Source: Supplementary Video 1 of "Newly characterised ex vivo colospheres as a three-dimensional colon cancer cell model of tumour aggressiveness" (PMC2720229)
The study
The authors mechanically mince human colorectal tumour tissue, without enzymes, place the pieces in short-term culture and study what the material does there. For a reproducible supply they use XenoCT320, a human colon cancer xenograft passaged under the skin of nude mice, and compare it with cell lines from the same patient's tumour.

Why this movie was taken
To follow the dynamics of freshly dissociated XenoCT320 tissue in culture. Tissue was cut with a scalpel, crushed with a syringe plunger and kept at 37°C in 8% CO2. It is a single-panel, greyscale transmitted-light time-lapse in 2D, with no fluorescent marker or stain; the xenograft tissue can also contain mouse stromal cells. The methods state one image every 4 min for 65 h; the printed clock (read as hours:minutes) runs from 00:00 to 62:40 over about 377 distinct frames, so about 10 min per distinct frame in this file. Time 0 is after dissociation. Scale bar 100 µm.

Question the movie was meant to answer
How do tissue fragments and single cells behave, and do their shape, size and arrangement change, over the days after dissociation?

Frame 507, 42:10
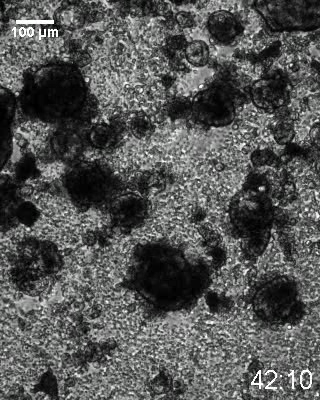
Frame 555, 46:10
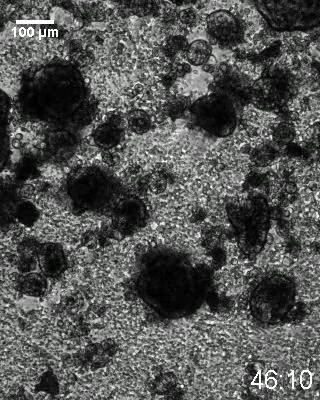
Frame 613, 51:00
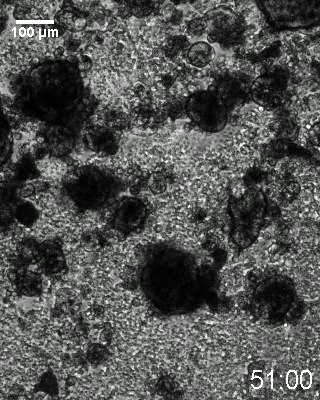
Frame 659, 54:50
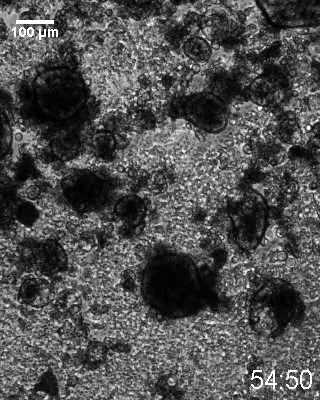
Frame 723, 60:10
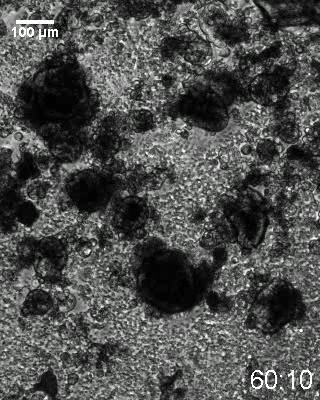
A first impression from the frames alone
Repeated swelling and collapse of one spheroid, with refilling after each collapse. Frames and notes: a pale, thin-walled bulge opens near 37:20, shrinks, returns at 39:40, is compact at 41:00, and large pale regions return at 54:50-55:30 and 62:20. The dark mass becomes off-centre as the pale part opens. Inference: a resealing epithelium pumps fluid into a lumen until it leaks or ruptures. The interest is that a freshly torn carcinoma fragment may regain barrier and transport function. Rotation of a lopsided body is the main rival.

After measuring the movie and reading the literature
One tumour fragment repeatedly bulges and shrinks
In one tumour ball about 0.15 mm wide, a clear, thin-walled pocket opened and shrank on the same side about 15 times in 26 hours, much as hollow organoids are known to do; why it does so was not tested.

What cannot be tested here comes first: whether the pocket is sealed, pumped full or ruptured. There is no dye, marker or depth information, and no second movie. The claim concerns one body in one movie.

That body, a fragment about 150 µm across, rounds up and darkens through the first day. From about 36 h a clear, thin-walled pocket opens on its lower-left side, shrinks and opens again. After 33 h there are 15 brightness peaks. In 10 of them the lower-left outline rises and falls by at least half, against 4.4 expected from shifted times; the opposite side does so in none. In 10 of 15 the whole outline rises and falls by at least 20%, against 5.3 expected. A looser 25% test passes all 15 but is easily met by chance. Examples are 1972→2572→1967 px² at frames 467, 477 and 485. A weaker notch was already active at 21-25 h. Focus, drift and culture-wide causes do not account for it.

The best reading is an off-centre lumen that changes its fluid content. The pocket becomes almost as transparent as the medium and pushes out the rim, on one side, for about 25 h. The source paper shows gland-like cavities with mucus and microvilli in these colospheres. Two results speak against the fuller story of pumping, rupture and resealing. The pocket does not empty faster than it fills: half-times are both 20 min, and the fall is faster in only 5 of 15. And the paper reports no tight junctions in these colospheres. Tilting of a lopsided body is less likely but not excluded: the dark core shifts by about 4 µm and is smaller in 10 of 14 peak-trough pairs, which fits either reading. Contraction of the wall may contribute.

The paper does not mention this. Its only figure of the experiment shows another field every 13 h. The phenomenon is known: PMC7903752 describes organoids that swell and suddenly collapse in events lasting 30 min to 2 h, out of step with each other, and models osmotic rupture. An intestinal paper on inflation-collapse dynamics could not be opened. What is left as new is modest: one freshly torn colon carcinoma fragment, without added matrix, cycling at one site at least 10 times in about a day. Fluorescent dextran with depth imaging would separate leak, contraction and tilt.

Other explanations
1. Rotation or tilting of a lopsided body (about 15%). For: the view is 2D; a lumen tipped over the cell mass would look dark; the dark core shifts by about 4 µm and shrinks slightly at peaks. Against: the bright and dark sides keep their bearings for about 25 h, the upper-right edge and the upper-left rim line stay put, and the outline grows on the pocket side only. Surface marks could not be tracked, so it is not excluded.

2. Active contraction and relaxation of the cell mass or wall, moving fluid around or out (about 14% as sole cause; it may contribute). For: rise and fall take the same time, and collapsed states look compact. Against: no neighbour was seen to be pulled in step, though this was not measured. The paper finds no mouse cells in XenoCT320 colospheres, but this body was not tested.

3. An open notch or cells being shed rather than a closed pocket (about 4% for the late cycles; more plausible at 21-25 h). For: no wall is visible at frames 259 and 297. Against: large late pockets have a rim.

4. Focus, illumination, drift or clock artefact (about 2%). Against: checks. Local lawn brightness dips slightly with the pocket (r=-0.40 in one patch), which is opposite in sign to the pocket and far smaller.

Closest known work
Nearest, opened: PMC7903752 (passages): mouse pancreas and human cholangiocarcinoma organoids. Organoids inflate, suddenly collapse to about the initial size and expand again; in three analysed pancreas organoids an event lasts 30 min-2 h, with 2, 3 and 7 events in 6 days, unsynchronised; more frequent in small organoids; modelled as osmotic influx and rupture. Same: repeated, unsynchronised swelling and shrinking on this time scale. Different, and all that is left as new: one freshly torn colon carcinoma xenograft fragment, on plastic without added matrix, an off-centre pocket, and about 10-15 cycles in about 26 h, without the fast-collapse asymmetry described there.

PMC8664257 (opened, passages): regenerating Hydra spheroids inflate osmotically, rupture and deflate in cycles; different organism.

PMC8419000 (Tallapragada 2021, intestinal organoid inflation-collapse dynamics): could not be opened; seen only as a reference in PMC11999871 (opened, passages). By title it may be the closest in tissue.

PMC8358442 (opened, passages): ovarian cancer spheroids with a 'temporally dynamic lumen'; passages seen concern lumen loss under collagenase and recovery.

PMC11269295 (opened, passages): pancreatic cancer organoids form lumens partly by fluid intake; lumens did not collapse under contractility drugs, including blebbistatin and calyculin, which counts mildly against contraction as sole cause.

PMC12238380 (opened, passages): lumen fusion and pressure; no spontaneous cycles in the passages seen.

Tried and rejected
- Slow fill and fast collapse: not supported. Half-times are equal (20 min); the fall is faster in only 5 of 15; skew not significant.
- The 25% rise-and-fall count as proof: too lenient, since shifted peaks pass 10.5 of 15 on average; only the 50% sector and 20% outline counts are used for the main claim.
- Threshold segmentation for area: dropped, because it cuts out the pocket when it is as bright as background. By that mask the correlation of area with brightness was 0.57 at 28-45 h but 0.02 at 45-63 h, for that reason.
- Regular period: rejected; autocorrelation side peak at most about 0.16.
- Culture-wide cause: not supported; other bodies are not in step.
- Focus shift: not supported.
- Optical density as a test of rotation: uninformative, the core is near black.
- Dark-core position and area as a test of rotation: inconclusive, fits both readings.
- Recurrence in other bodies: other bodies change shape, but the same cycle was not shown in any.

